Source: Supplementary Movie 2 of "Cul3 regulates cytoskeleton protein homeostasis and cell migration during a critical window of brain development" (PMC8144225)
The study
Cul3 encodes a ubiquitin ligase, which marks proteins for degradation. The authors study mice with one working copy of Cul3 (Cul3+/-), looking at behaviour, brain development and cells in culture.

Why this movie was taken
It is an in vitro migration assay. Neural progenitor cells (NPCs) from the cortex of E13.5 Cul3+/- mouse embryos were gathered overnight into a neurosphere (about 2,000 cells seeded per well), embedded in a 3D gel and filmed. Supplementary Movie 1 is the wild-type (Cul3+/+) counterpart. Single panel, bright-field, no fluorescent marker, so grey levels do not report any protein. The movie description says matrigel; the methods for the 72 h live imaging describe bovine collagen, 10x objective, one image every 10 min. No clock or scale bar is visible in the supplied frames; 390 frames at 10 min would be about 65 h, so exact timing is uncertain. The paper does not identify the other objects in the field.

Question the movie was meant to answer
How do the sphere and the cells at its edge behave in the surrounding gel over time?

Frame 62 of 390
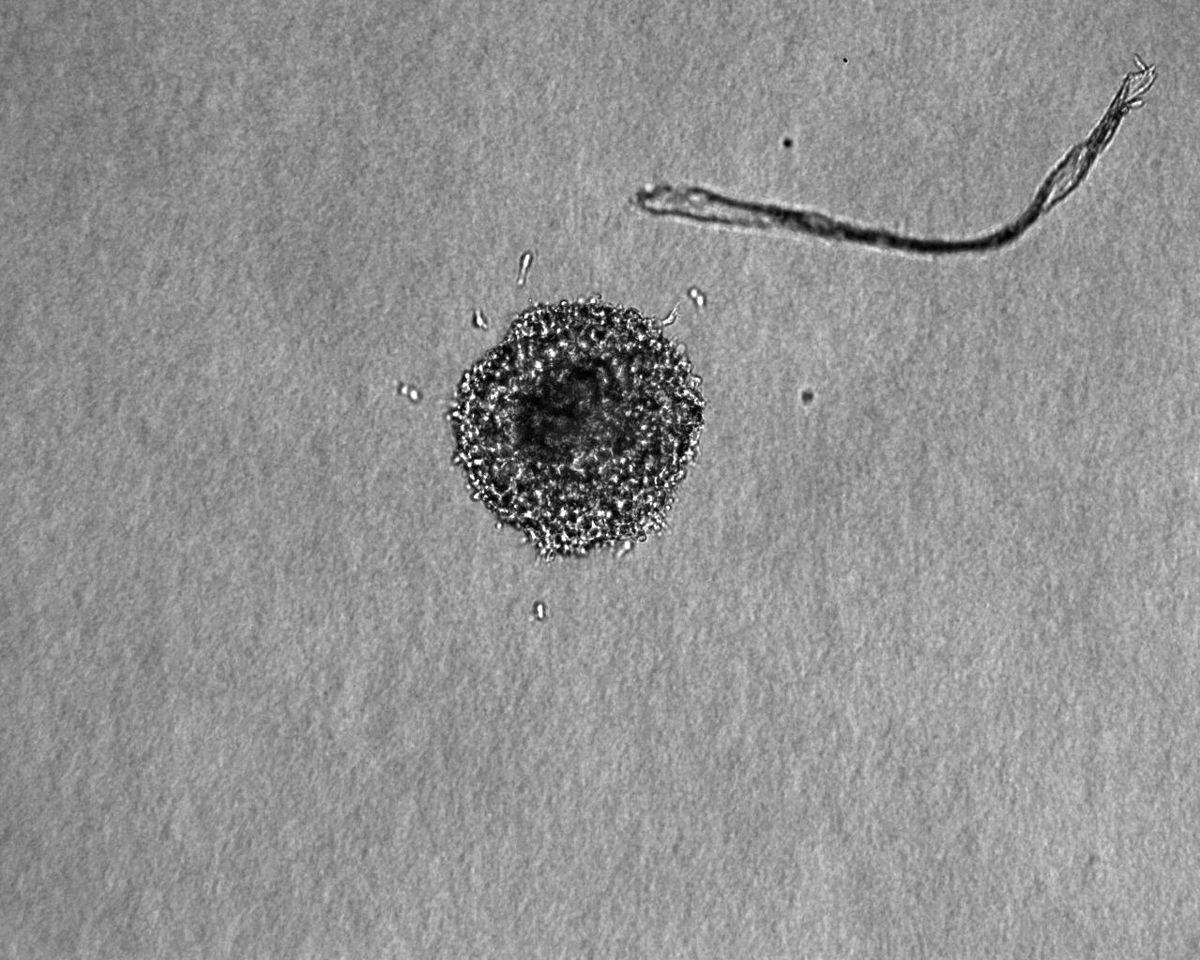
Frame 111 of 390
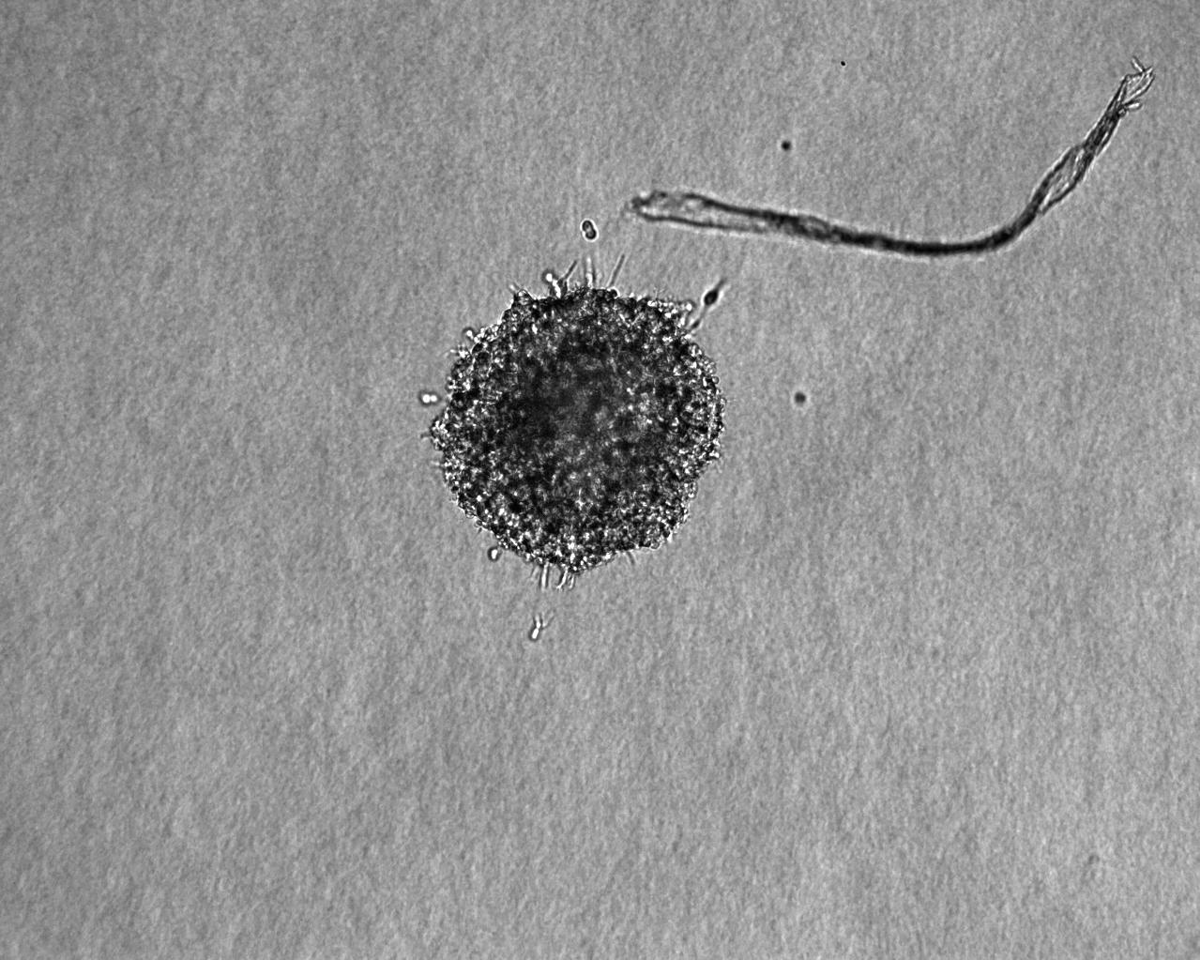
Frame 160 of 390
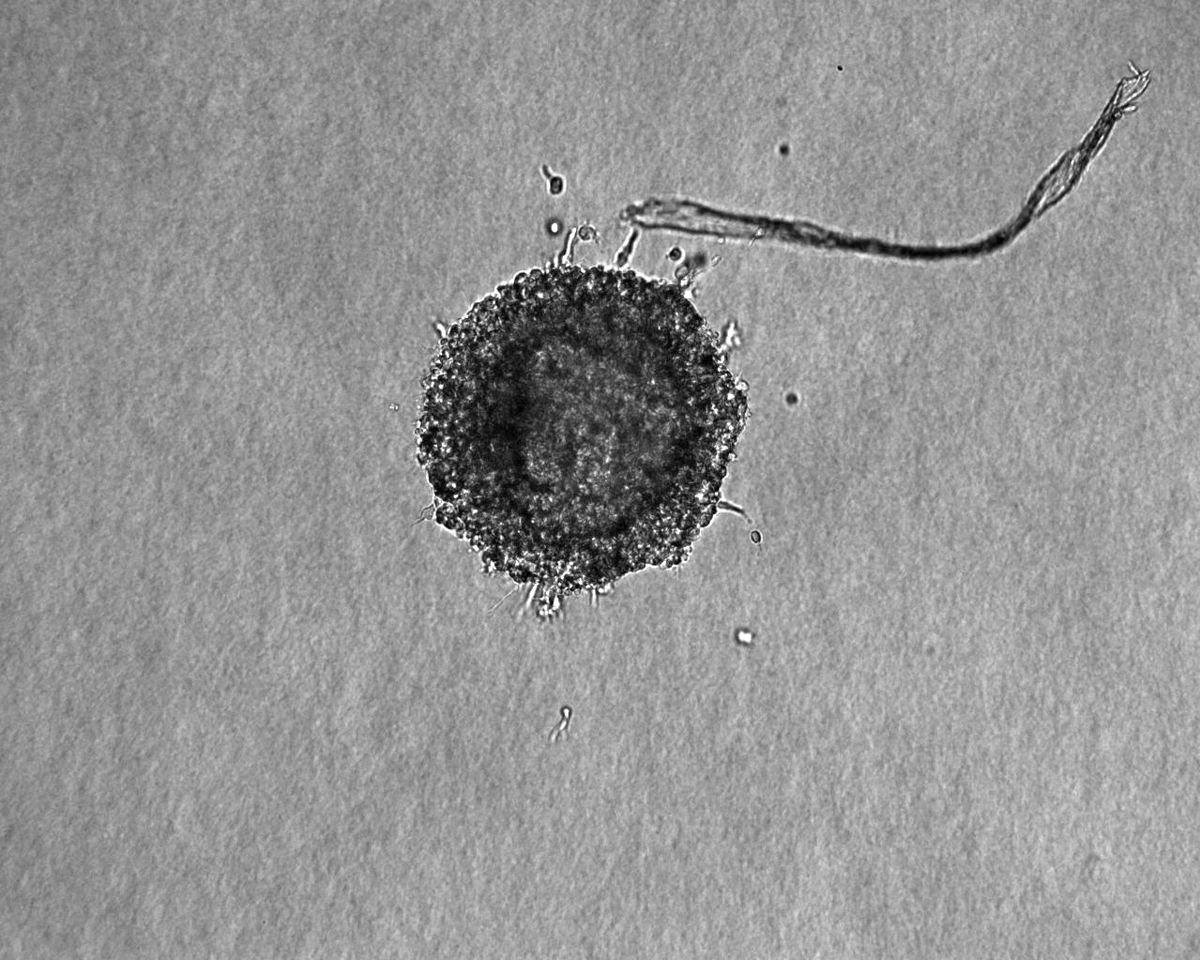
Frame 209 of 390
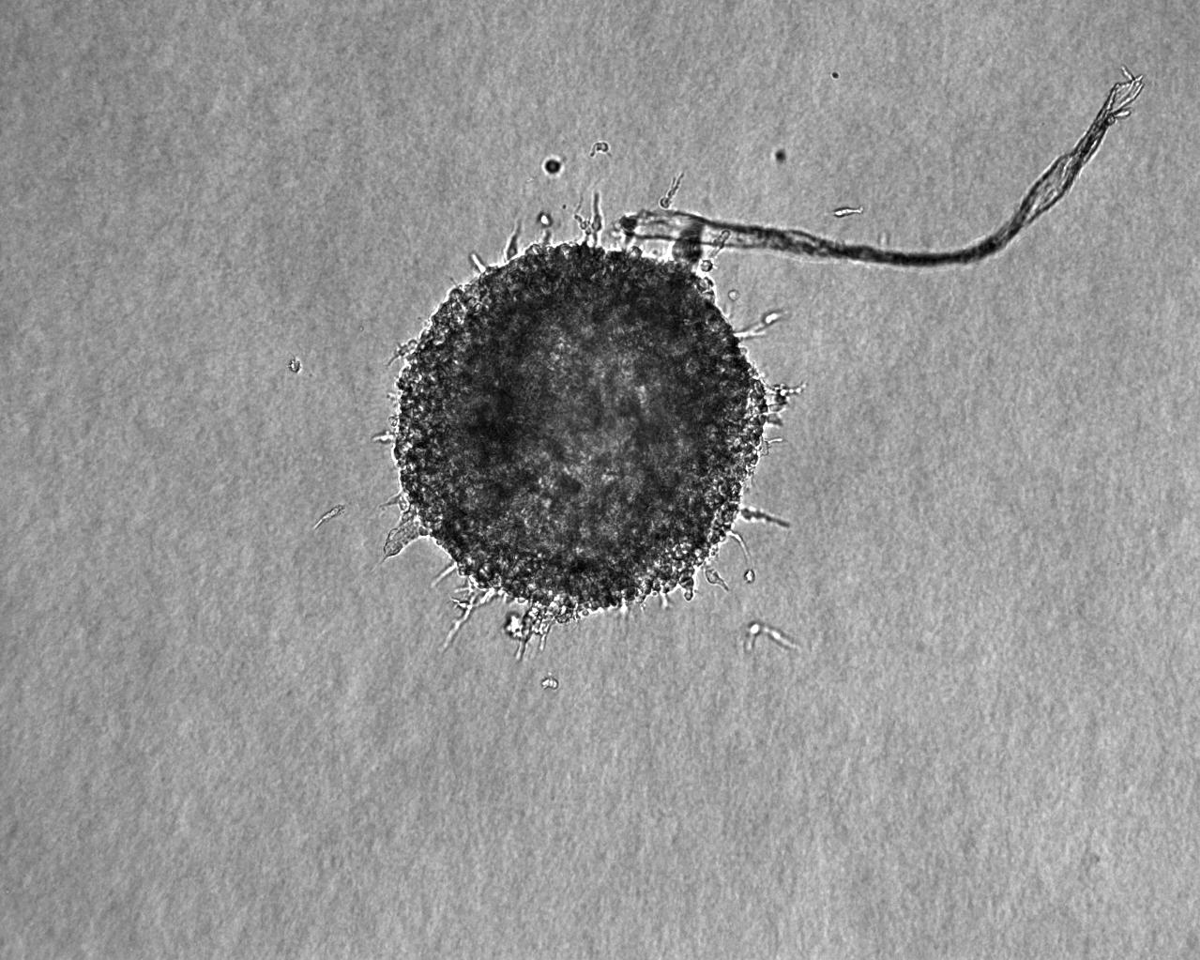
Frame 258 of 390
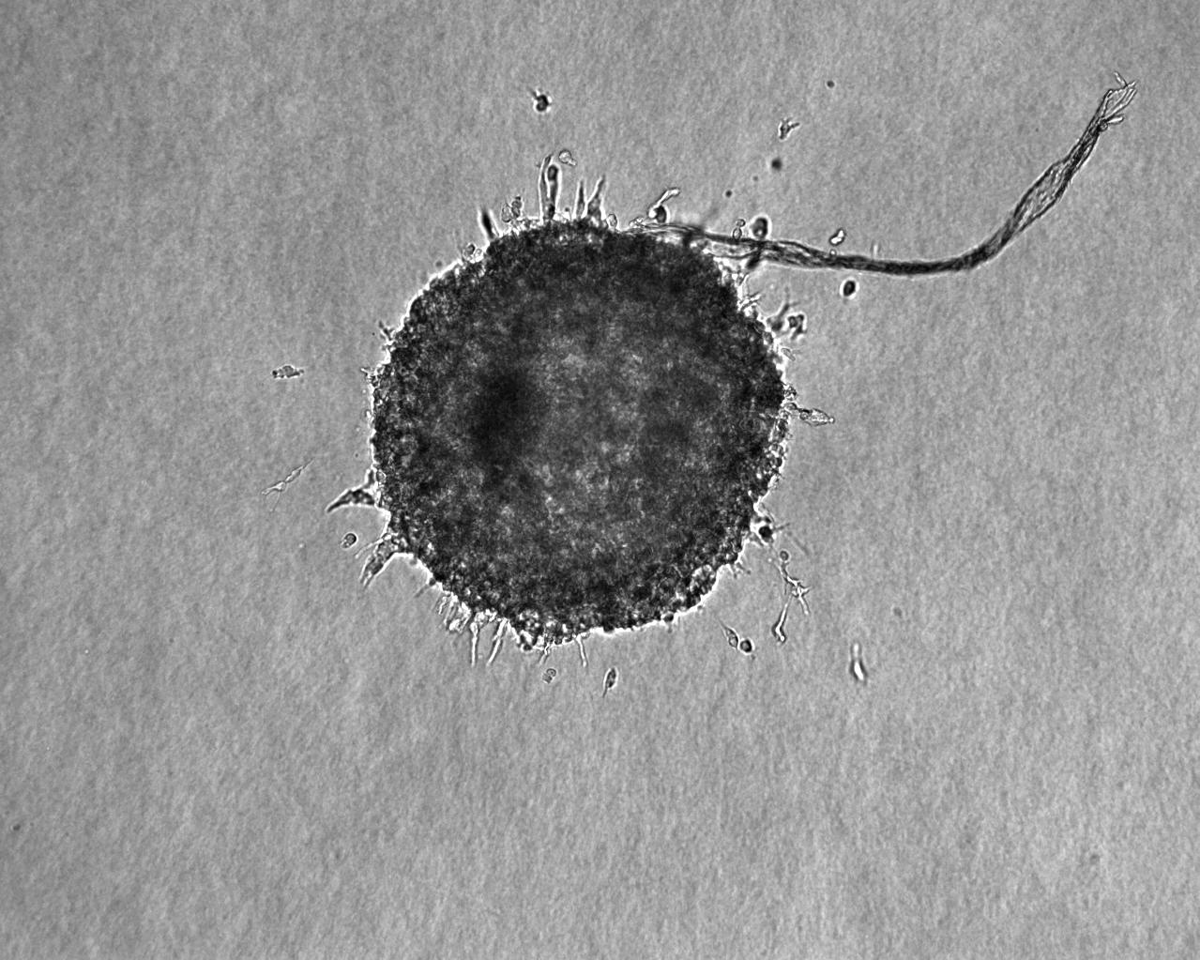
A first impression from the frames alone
Gel moves inward while the sphere boundary moves outward through it. Seen: the right-hand speck holds still until about frame 45, then creeps steadily toward the sphere, by roughly a tenth of the starting diameter by frame 189. Over the same time the rim advances roughly a third of that diameter toward it. The strand also moves toward the sphere and its near end is overtaken rather than pushed away. Established: a solid body that only swells inside an elastic gel should push the gel outward. Inference: the edge therefore does not advance by pushing alone. Rim cells probably pull matrix in and then invade, engulf or digest it, or the sphere spreads along a surface. The creep starts at about the time the first cells escape, when the right side has few projections and almost no free cells, so the cohesive rim itself may supply much of the pull. The summary notes the contraction but not this opposition, which bears on what sphere widening means in such assays.

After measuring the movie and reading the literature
Growing neural sphere draws in its surrounding gel
In two of two movies, one normal and one Cul3-mutant, the gel around a growing ball of mouse neural progenitor cells creeps inward from every side while the ball's edge advances outward and, as seen in projection, overtakes it.

The limits come first: there is one sphere per genotype, no drug, no cell-free gel and no depth information, so what follows establishes a motion, not its cause.

The first reader noticed that a speck and a strand creep toward a growing neural progenitor sphere while its edge advances toward them. This is real. The right-hand speck moves 27 px inward by frame 189 while the rim on its row advances 80 px. The strand is drawn in too, and its near end is overlapped by the rim.

Markers on one side could be drift, so I tracked the faint bright-field texture of the gel. Every accepted window moves inward, 830 of 830 in the mutant and 797 of 797 in the wild type. Displacement falls with distance and converges within 10-30 px of each sphere's centre, which argues against drift, magnification change and uniform shrinkage. Motion turns inward around frames 13-30, earlier than the reader's frame 45, after a brief outward settling, and then grows to 61 and 49 px. In 10 of 10 intervals, gel centred 9-14 px outside the rim moves inward while the rim moves outward; the same code recovers an imposed outward push.

The likeliest cause is traction on an adherent gel combined with growth and invasion. In fibrosarcoma spheroids, blocking myosin or ROCK cuts the same motion about tenfold; here that is inference. How the rim passes the gel is unknown. Two measurements counsel caution: near the sphere, markers move 1.6-2 times more than neighbouring texture, and one farther speck moves less, so texture probably mixes depths; and the collagen was cast in two layers, so the outline may pass gel lying at another depth. After about frame 175 a projection touches the speck. Whether rim or escaping cells pull is undecided: sectors with more projections did not pull faster, but the test is weak.

The paper plots furthest-cell radius, tracks, speed, path length, displacement and persistence; I found no account of gel motion in the passages, figures and supplements examined.

The phenomenon is known in kind. Carcinoma spheroids growing while collagen flows inward were described explicitly, with pushing at the surface and pulling beyond; glioblastoma and lung tumour spheroids are similar. What is left as new is the cell type and the long, increasing course, and less securely the lack of a pushed zone. It is a modest new case, useful mainly as a reminder that tracks in this assay are measured in a moving gel.

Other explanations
(a) Stage drift: rejected; opposite sides move oppositely.
(b) Magnification or focus change, or uniform gel shrinkage: disfavoured, about 5%; linear-in-r fits are worse and convergence follows each sphere. A cell-free gel is missing; shrinkage of an anchored gel with non-uniform stiffness is not formally excluded.
(c) Gel settling at the start: seen, but outward, frames 1-13.
(d) Swelling alone pushing the gel outward: contradicted at the imaged plane. A pushed layer thinner than about 9 px, or in other planes, is not excluded.
(e) Depth overlap: texture and rim may lie at different depths, so 'through it' may partly mean 'past it'. Supported by the marker/texture mismatch and the two-layer collagen preparation, which could favour spreading along an interface. About 40% as a contributor to rim overtaking; it does not remove the inward motion.
(f) Protease digestion alone: in a tense anchored gel a digested hole should open outward (inference), so digestion may help the rim advance but not draw gel in.
(g) Escaped or protruding cells do the pulling: not excluded; sector test weak.

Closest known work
Nearest: PMC4896628 (Kopanska 2016; opened, passages read). CT26 carcinoma spheroids grow in collagen I while collagen flows inward, measured by bright-field correlation and beads; it explicitly describes pushing at the surface and pulling from about 30 um outward, and notes that the gel frame moves inward under migrating cells. Same: growth opposed by inward gel, similar method. Differs: tumour cells; contraction speed peaks near 30 h then declines; a pushed zone next to the spheroid.
PMC7192581 (Mark 2020; opened, passages): radial inward bright-field displacement around glioblastoma and other tumour spheroids. Differs: tumour cells, 12-24 h.
PMC4791242 (opened, passages): fibrosarcoma spheroids pull beads in before invasion; drugs and beta1 integrin knock-down reduce it; pull decays over days.
PMC10585335 (opened, passages): lung tumour spheroids proliferate, yet outward deformation was not seen in A549.
PMC11078555 (includes non-tumour MCF-10A, spheroids on top of collagen), PMC13639091 (fibroblast spheroids) and PMC7854660, opened, passages: inward collagen displacement around spreading spheroids.
Left as new: only the cell type (cortical progenitors) and the long, increasing time course. Searches for neural versions found none in titles or abstracts; this is a limited, open-access search.

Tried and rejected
Scripts that returned nothing: checks, rerun as 6, 8 and 39. Coarse equivalent radii include the protrusion fringe and are not used; only row positions are. Right-speck tracking after about frame 210 and strand-left after about 230 failed and are not used. Sector correlation of protrusion area and pull: no significant relation in 10 of 10 comparisons. The texture power law was set aside after markers and texture disagreed near the sphere. Genotype difference (61 vs 49 px) not claimed: n=1 each. The size of the effect on the paper's cell speeds was not measured. Physical units not given.

